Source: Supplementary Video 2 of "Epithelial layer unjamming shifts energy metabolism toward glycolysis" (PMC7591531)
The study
The authors grow MDCKII dog kidney epithelial cells to confluence inside a rectangular PDMS mask on a collagen-I-coated polyacrylamide gel, lift the mask to create free space, and measure cell movement, shape, traction forces and energy metabolism across the layer.

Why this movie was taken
It shows the layer after the barrier is lifted; a companion movie shows the layer still confined. Cells stably express nuclear-targeted mCherry-Peredox, a redox sensor; here the fluorescence marks nuclei (grey; probably the mCherry channel, not stated for this movie). The same region is shown by phase microscopy and by fluorescence, apparently one after the other, with title cards. The layer centre (bulk) appears to be at left and the free space at right. The printed clock reads 24:00 in the last frame, presumably hours:minutes; the frame interval is not given. Scale bar 250 µm.

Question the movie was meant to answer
What, if anything, happens to cell movement, cell shape and the layer edge after the barrier is removed, and where in the layer?

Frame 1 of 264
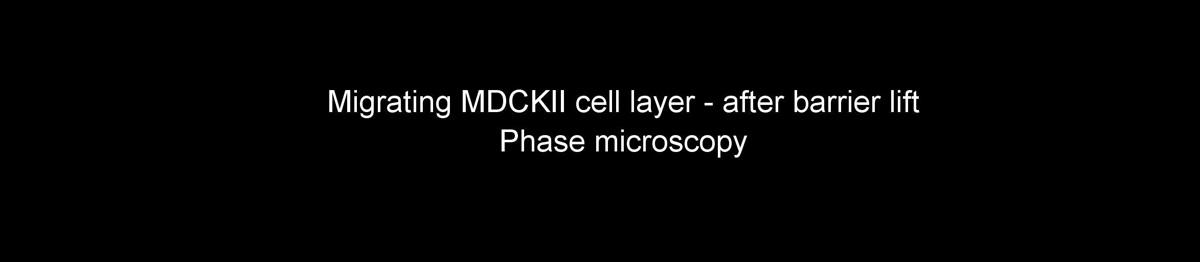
The system is a sheet of MDCKII kidney epithelial cells, joined to each other by cadherin-based junctions coupled to actomyosin and anchored through integrins to collagen I on a soft polyacrylamide gel. Each cell can pull on the gel and on its neighbours, so force and movement can pass from cell to cell. In other studies of confluent MDCK layers, crowding slows movement and keeps cells compact, a state often called jammed. When free space opens, cells at the margin typically extend lamellipodia and crawl outward, some becoming leaders, and the cells behind spread and follow, with motion reaching the interior only after a delay. Rac-driven protrusion, ERK signalling and tension across junctions have all been implicated, and this work costs ATP, which is probably why the authors pair mechanics with a redox sensor.

Lifting the PDMS mask tests whether a new free edge alone is enough to change cell movement and shape, and how far into the bulk any change reaches. No cells are visible yet: this frame is a title card announcing the phase-microscopy sequence after barrier lift. Its word "migrating" is the authors' label, so the layer's starting density, edge and motion remain to be seen.

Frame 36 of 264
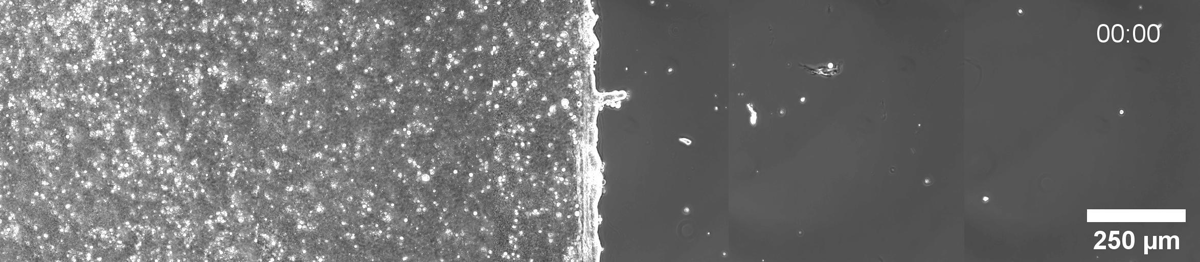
At clock zero, the MDCKII cells form a packed sheet that still keeps the shape of the mask: its margin is nearly straight, with shallow bulges, and no broad, flat lamellipodia reach onto the bare gel. The marginal cells make a bright, ridge-like band, which suggests they are piled up or thickened where the PDMS wall stopped their spreading; phase halos exaggerate its height. One clump projecting past the margin looks like rounded cells or torn material left by the lift rather than a crawling leader.

Many bright round bodies dot the sheet, more densely deep in the bulk than near the edge. They are probably extruded or dying cells on top, with some rounded for mitosis; in other epithelia, crowding drives live-cell extrusion. Phase alone cannot separate these. The free gel holds only scattered cells or debris, so it offers the layer open collagen I. Movement cannot be judged yet.

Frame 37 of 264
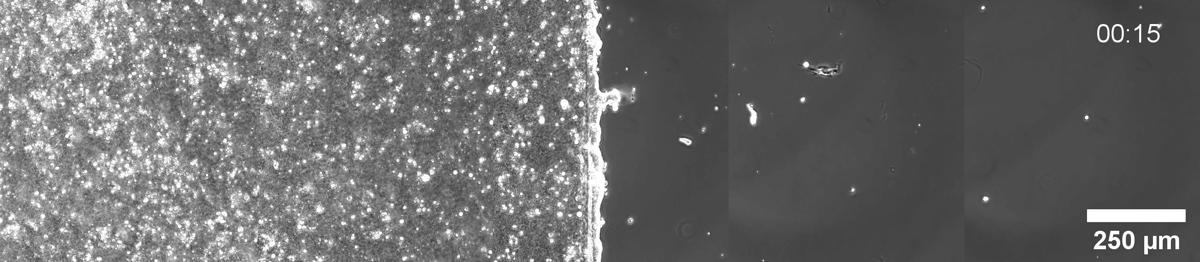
The sheet responds at once, mainly by easing outward rather than crawling. In its first 15 minutes of freedom the marginal ridge shifts about 8 µm toward the free gel and tissue about 100 µm behind it about 2 µm, while tissue more than 250 µm behind and bodies fixed to the gel hold still. A prompt shift that fades so quickly inward fits crowded cells decompressing once the PDMS wall is gone, perhaps with some active pushing. Most of the margin still forms a thick, nearly straight ridge without broad lamellipodia.

The projecting clump is the exception. Its bright body shortens by about 20 µm, and a thin, flat fan now reaches roughly 40 µm beyond it over the gel. The fan looks like a lamellipodium, so the clump probably contains living cells that are already attaching to collagen I, not just torn material.

Deep in the bulk, most round bodies keep their places to within a few micrometres, while about a third vanish or change appearance, with no shared drift. This fits loosely held extruded or dying cells on a nearly stationary layer. It is not evidence that the layer has become fluid, because phase contrast barely resolves the attached cells beneath.

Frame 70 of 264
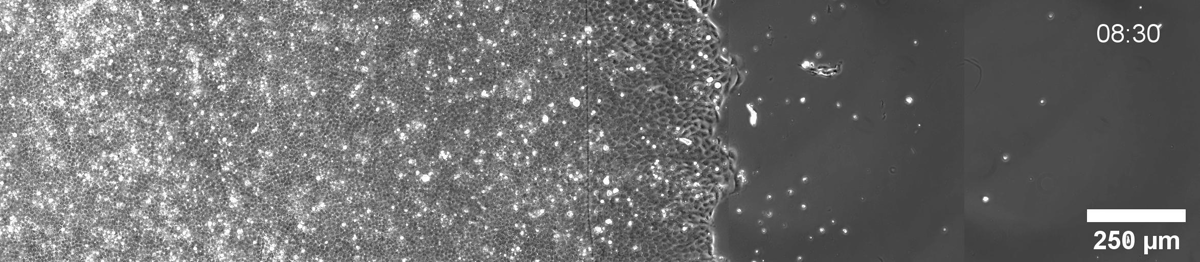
The sheet has started to migrate collectively. Its margin has crossed roughly 320 µm of open gel in about eight hours, near 25–30 µm per hour over the first two hours and then near 40. A fixed elongated body on the gel is overtaken without moving, so this is real advance.

The projecting clump acts as an early leader: its flat fan widens, its rounded cells spread out, and by about 3:30 it has merged into a bulge of the front. The marginal ridge thins and disperses between about 1:45 and 5:45, supporting the view that material was piled up there. From about 2:00 to 3:00, other broad, flat cells lead shallow bulges, probably pulling through Rac-driven lamellipodia and new integrin adhesions. The cells behind remain joined and become visibly larger, so spreading supplies at least part of the new area; division could add to it.

Deep in the bulk the cells remain small and packed, and the round bodies on them stay about as numerous, although they thin out closer to the margin. The cell outlines are clearer, perhaps partly from focus, but this doesn't show that they are moving. The response so far is graded, strongest near the free edge.

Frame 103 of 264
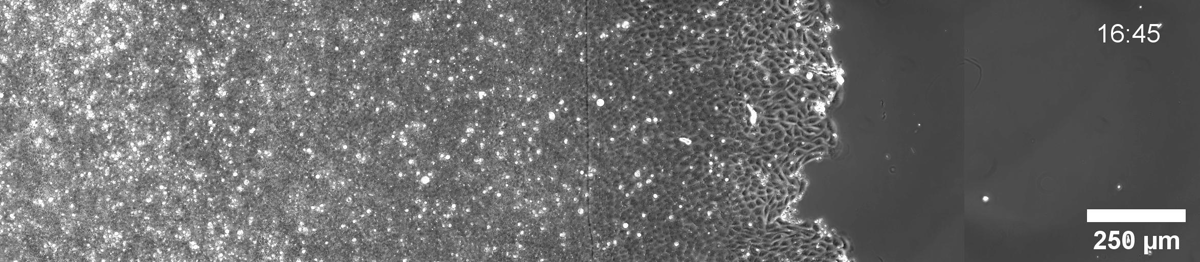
The sheet keeps advancing as a connected tissue, but its margin becomes more uneven. It gains roughly 170 µm at the deepest notch to 340 µm at the lower lobe in 8.25 hours, averaging about 30 µm per hour; the upper lobe slows from about 40 to below 30 after about 11:15. Deepening notches separate broad lobes led by flat, probably lamellipodial cells. Local differences in traction or adhesion could cause this, and fragments collecting at the margin might hinder some cells.

Cells behind the margin move too. Two round bodies riding on the sheet travel about 200 µm toward free space while the front beside them gains about 250 µm. If they track the cells beneath, followers move nearly as fast as leaders and the tissue between stretches. Many followers are elongated, consistent with tension through junctions, and cells pass around a body fixed to the gel without losing contact.

Cells remain largest near the front and smaller farther back. Phase still cannot establish whether the deep bulk moves.

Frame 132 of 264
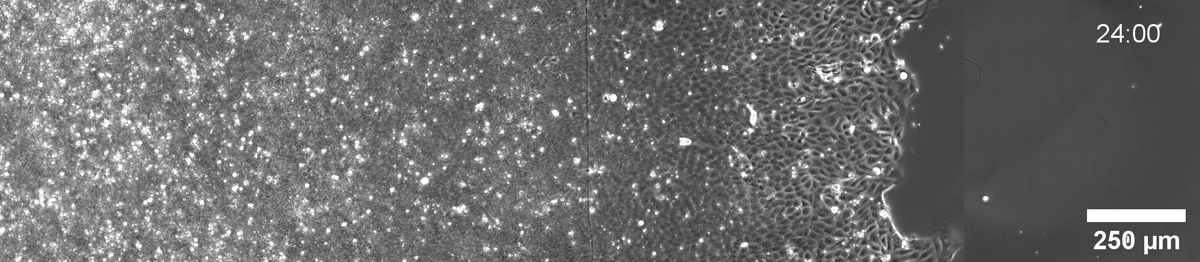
The sheet evens out its front by closing a deep notch, so the margin does not simply grow more uneven as before. The upper lobe advances about 170–230 µm in 7.25 hours, near 25 µm per hour, continuing its slowdown, while the notch base gains about 230–270 µm. The lobes meet around 21:30 and join into continuous epithelium by 22:45, enclosing the debris rather than being stopped by it. Joining suggests new cadherin contacts.

A smooth, bright arc forms along the outward flank of the lower lobe by about 20:15, before the lobes meet, and later borders the join. It advances only about 10 µm per hour, whereas a broad, fan-shaped cell beside it leads the lobe's tip outward. The arc could be a tensed actomyosin cable or simply a thickened edge.

Cells near the former notch become larger and more polygonal, as if spreading relaxes some earlier elongation.

Movement fades with distance: single round bodies riding roughly 600–750 µm behind the front drift outward about 85 and 30 µm, whereas some about 1.2 mm back stay put. This supports a graded response, although stationary bodies may be stuck to the gel.

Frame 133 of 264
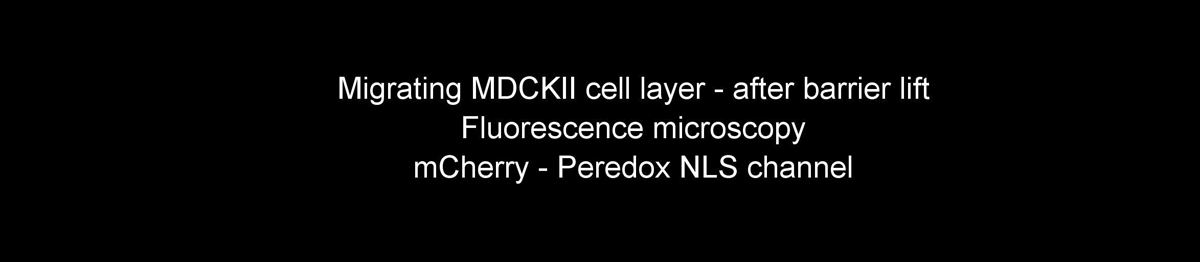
The tissue doesn't change here: the phase sequence ends at 24:00, and this title card introduces the fluorescence sequence. It confirms that the signal is the mCherry part of nuclear-targeted Peredox. From other work, Peredox joins an NADH-binding Rex domain to T-Sapphire, whose brightness follows the NADH:NAD⁺ ratio, while mCherry is largely insensitive and corrects for sensor amount. Nuclear mCherry should therefore mark cell positions; its brightness alone will not report metabolism.

Nuclei can address what phase left open. If the deep bulk is truly stationary, its nuclei should hold their positions; if the round bodies were merely stuck, nuclei beneath could move past them. Wider nuclear spacing near the front would support cell spreading, while paired daughter nuclei would reveal division. Extruded or dying cells may appear as condensed, bright nuclei, though expression also varies between cells.

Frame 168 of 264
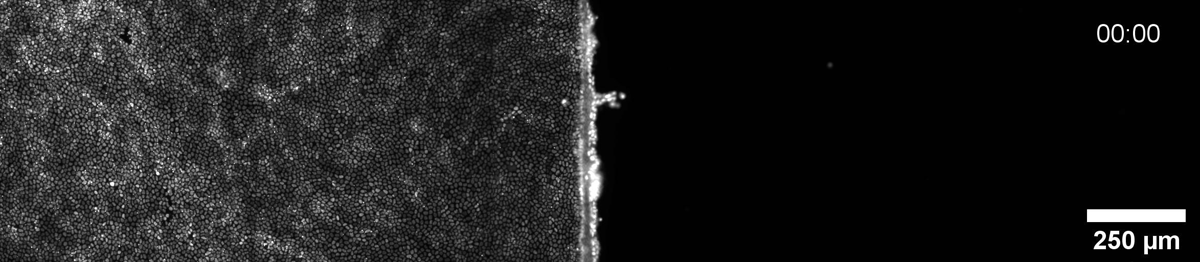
The clock returns to zero, and the mCherry-marked nuclei show the MDCKII sheet before it responds. Nuclei are small, round and tightly packed, roughly 12–15 µm apart, with no obvious widening from the deep bulk to just behind the margin. The cells therefore start crowded throughout, so any later gradient in nuclear spacing should be a response to free space.

At the margin, nuclear signal merges into an intense band tens of micrometres wide. This supports piled-up cells where the mask wall stood, since stacked nuclei add their light, though rounded or dying cells could also contribute. The projecting clump contains bright, nucleus-like spots, so it includes cells or their remains rather than only torn matrix. The free gel is almost unlabelled, so most bodies there are probably debris.

Patchy brightness across the bulk probably reflects uneven sensor expression. A few small dark gaps could be holes or non-expressing cells. Movement cannot yet be judged.

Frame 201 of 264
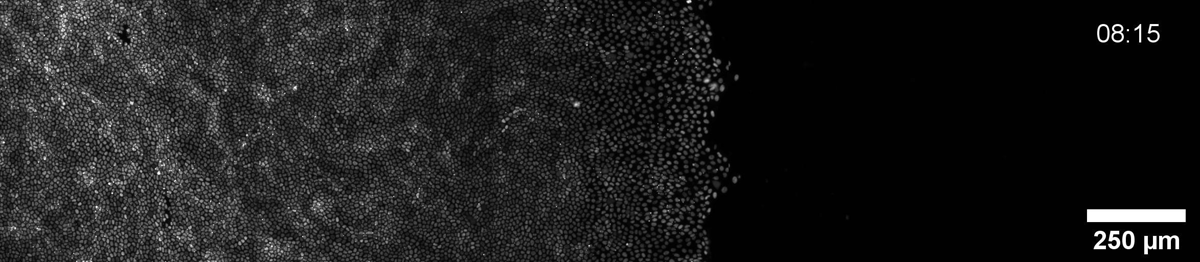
The crowded margin relaxes, unpacks and feeds cells into the advancing sheet. Nuclei just behind it shift about 8 µm outward in 15 minutes, then slow within an hour, as expected of released compression. The stacked nuclei begin to separate by 1:15, and most of the band is single nuclei by 2:45; one dense patch loosens until about 5:30 while moving outward. The clump also opens into nuclei that join the front. Most piled-up cells were therefore probably alive and able to spread, though small bright specks suggest that some died.

The outer nuclei advance roughly 280–320 µm, matching the phase front. Near the front, nuclei nearly double in projected area, as expected if cells flatten, but their spacing only widens from about 14–15 to 16–17 µm because unpacking keeps supplying cells. Some cells also divide: in several, mCherry disperses through the cell and returns within about 45 minutes as two small daughter nuclei.

Movement spreads inward, but not far. Outward speeds above 2 µm per hour reach about 80 µm behind the original margin by 2–3 hours and about 160 µm by 5–6 hours, while a chain of bright nuclei about 200 µm behind barely shifts. Deeper, nuclei show no net outward flow and jitter by less than 1 µm per hour after about 2:00, so stationary bulk cells, not merely stuck bodies, are now better supported.

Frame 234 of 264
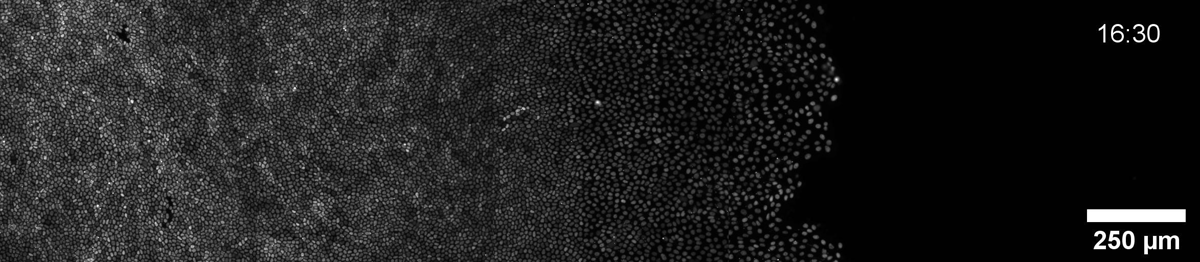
The sheet moves outward mainly by stretching its outer cells, while the inner limit of the moving zone stays where it was. The upper lobe's leading nuclei advance about 290 µm, slowing from about 40 to below 30 µm per hour, and the bright body riding near the original margin moves about 55 µm as it passes into faster tissue. The tissue between them lengthens by more than half. Outward speed still falls to 2–3 µm per hour about 120 µm behind the original margin and to almost nothing 250 µm behind. The chain of bright nuclei and the gaps deep in the bulk stay put. Shape changes reach only slightly further: nuclei up to about 100 µm behind that margin enlarge and turn their long axes toward free space, as if pulled through their junctions.

Near the front, nuclei spread to about 20–21 µm apart, suggesting further flattening. Division adds cells: one nucleus releases its mCherry at about 13:00 and two daughters form by 14:00. In the strip ahead of the body, nuclei rise by about a fifth while its area grows by more than half, so spreading contributes more here.

The row of narrow nuclei lies on a fixed image seam. Blurred bright cells behind the margin travel nearly as fast as the leaders, supporting follower movement. After about 13:45 a notch deepens between lobes, matching the phase sequence.

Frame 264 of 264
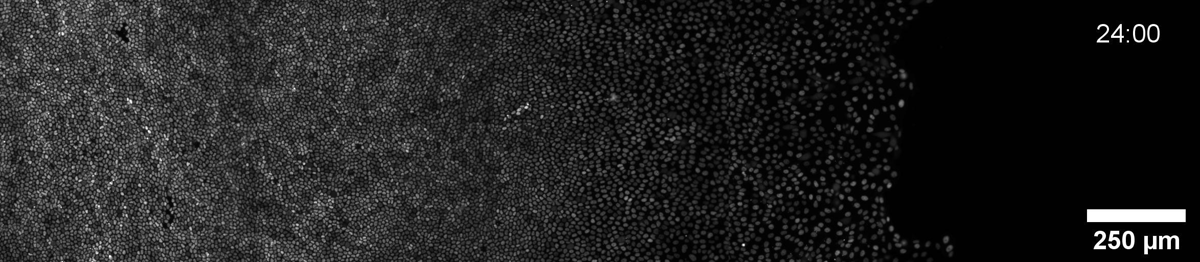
The MDCKII sheet repairs its uneven front while its deep bulk remains anchored and its followers slow down. The upper lobe slows to about 24 µm per hour, but the lower lobe's tip keeps near 38. Cells fill the notch, the lobes meet by 21:30, and nuclei then crossing the former gap confirm continuous tissue. Compact nuclei line the slow margin there, which advances only about 10 µm per hour; this fits a tensed edge, but actin is unseen. Tissue that has spread just beyond the original margin slows from about 12 to 3 µm per hour, so by the end movement is concentrated near the front.

If the fading bright body still tracks its cells, it moves roughly 40 µm, and the strip ahead of it has lengthened about eightfold since barrier lift, from about 90 to 720 µm. Nuclei lie about 21–25 µm apart near the front, but over the whole strip area per cell has risen only about 1.8-fold. Added cells therefore supply much of the growth: the unpacked margin gave many, and divisions continue. Several dim, diffuse cells near the front are dividing, since two daughter nuclei follow within about an hour; others could be nuclear rupture or defocus.

Farther back, the nuclear chain and bulk gaps hold. Free space thus drives graded spreading, without net outward flow of the deep bulk within 24 hours.

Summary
MDCKII cells form a junction-linked sheet on collagen I. Free space lets its outer cells crawl, flatten and probably pull on those behind. At 0:00 nuclei are packed about 14–15 µm apart throughout, and the margin is a nearly straight ridge of piled-up cells. It eases outward about 8 µm in the first 15 minutes, like released compression, while a clump at the margin spreads the first flat fan. The front advances near 25–30 µm per hour for the first two hours, the ridge unpacks by about 5:45, and broad, flat cells, probably with lamellipodia, lead from about 2:00 to 3:00. The front gains roughly 280–320 µm by 8:30, reaching about 40 µm per hour. Followers enlarge, many elongate, and some divide, without losing contact. Later the upper lobe slows to about 25 µm per hour, while notches deepen. Neighbouring lobes meet around 21:30 and form continuous tissue by 22:45. By 24:00 the front lies roughly 750 µm beyond its start and nuclei near it are about 21–25 µm apart, yet landmarks deep in the bulk have not moved outward.

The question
Barrier removal triggers collective outward migration and cell enlargement, both strongest at the edge. The straight, thick margin becomes thin and lobed, then partly smooths. Frames 36, 70, 103 and 132 show this in phase; frames 168, 201, 234 and 264 show nuclear spacing widening toward the front. Movement does spread backward, reaching about 160 µm behind the original margin by 5–6 hours, but then stops there. By the end, nuclei up to about 100 µm behind that margin are larger and turned toward free space. Deeper nuclei jitter by less than 1 µm per hour after about 2:00, no faster than in the confined layer of the companion movie, whose edge stays in place over its 4:45. The movie answers clearly for edge movement and spreading, and shows no mobilisation of the deep bulk in this region. Subtle changes in bulk cell outlines remain unresolved, and it is a single region.

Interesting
First, the confined margin is a cell reservoir, and division adds to it. The strip ahead of a bright body lengthens about eightfold, but area per cell rises only about 1.8-fold, so more cells must fill it. From 8:15, after the ridge has unpacked, nuclei there still increase from about 1,030 to 1,430, and individual divisions are visible (fairly sure). How much each source supplies is less certain, because stacked nuclei cannot be counted at the start. Confocal stacks, nuclear tracking and mitotic inhibition could separate them.

Second, the lower lobe's outward flank forms a smooth, bright arc by about 20:15, before the lobes join. Later lined by compact nuclei, it advances only about 10 µm per hour beside a faster fan-shaped leader. It may be an actomyosin cable that restrains crawling (low to moderate confidence). Live actin or myosin imaging, and laser cutting of the arc, would test this.

Third, small unlabelled gaps in the bulk persist for 24 hours. They could be non-expressing cells, whose stable outlines would imply little neighbour exchange, or true holes that the crowded sheet fails to close. Persistence is quite certain, the cause is not. A DNA dye with a membrane marker would distinguish them.

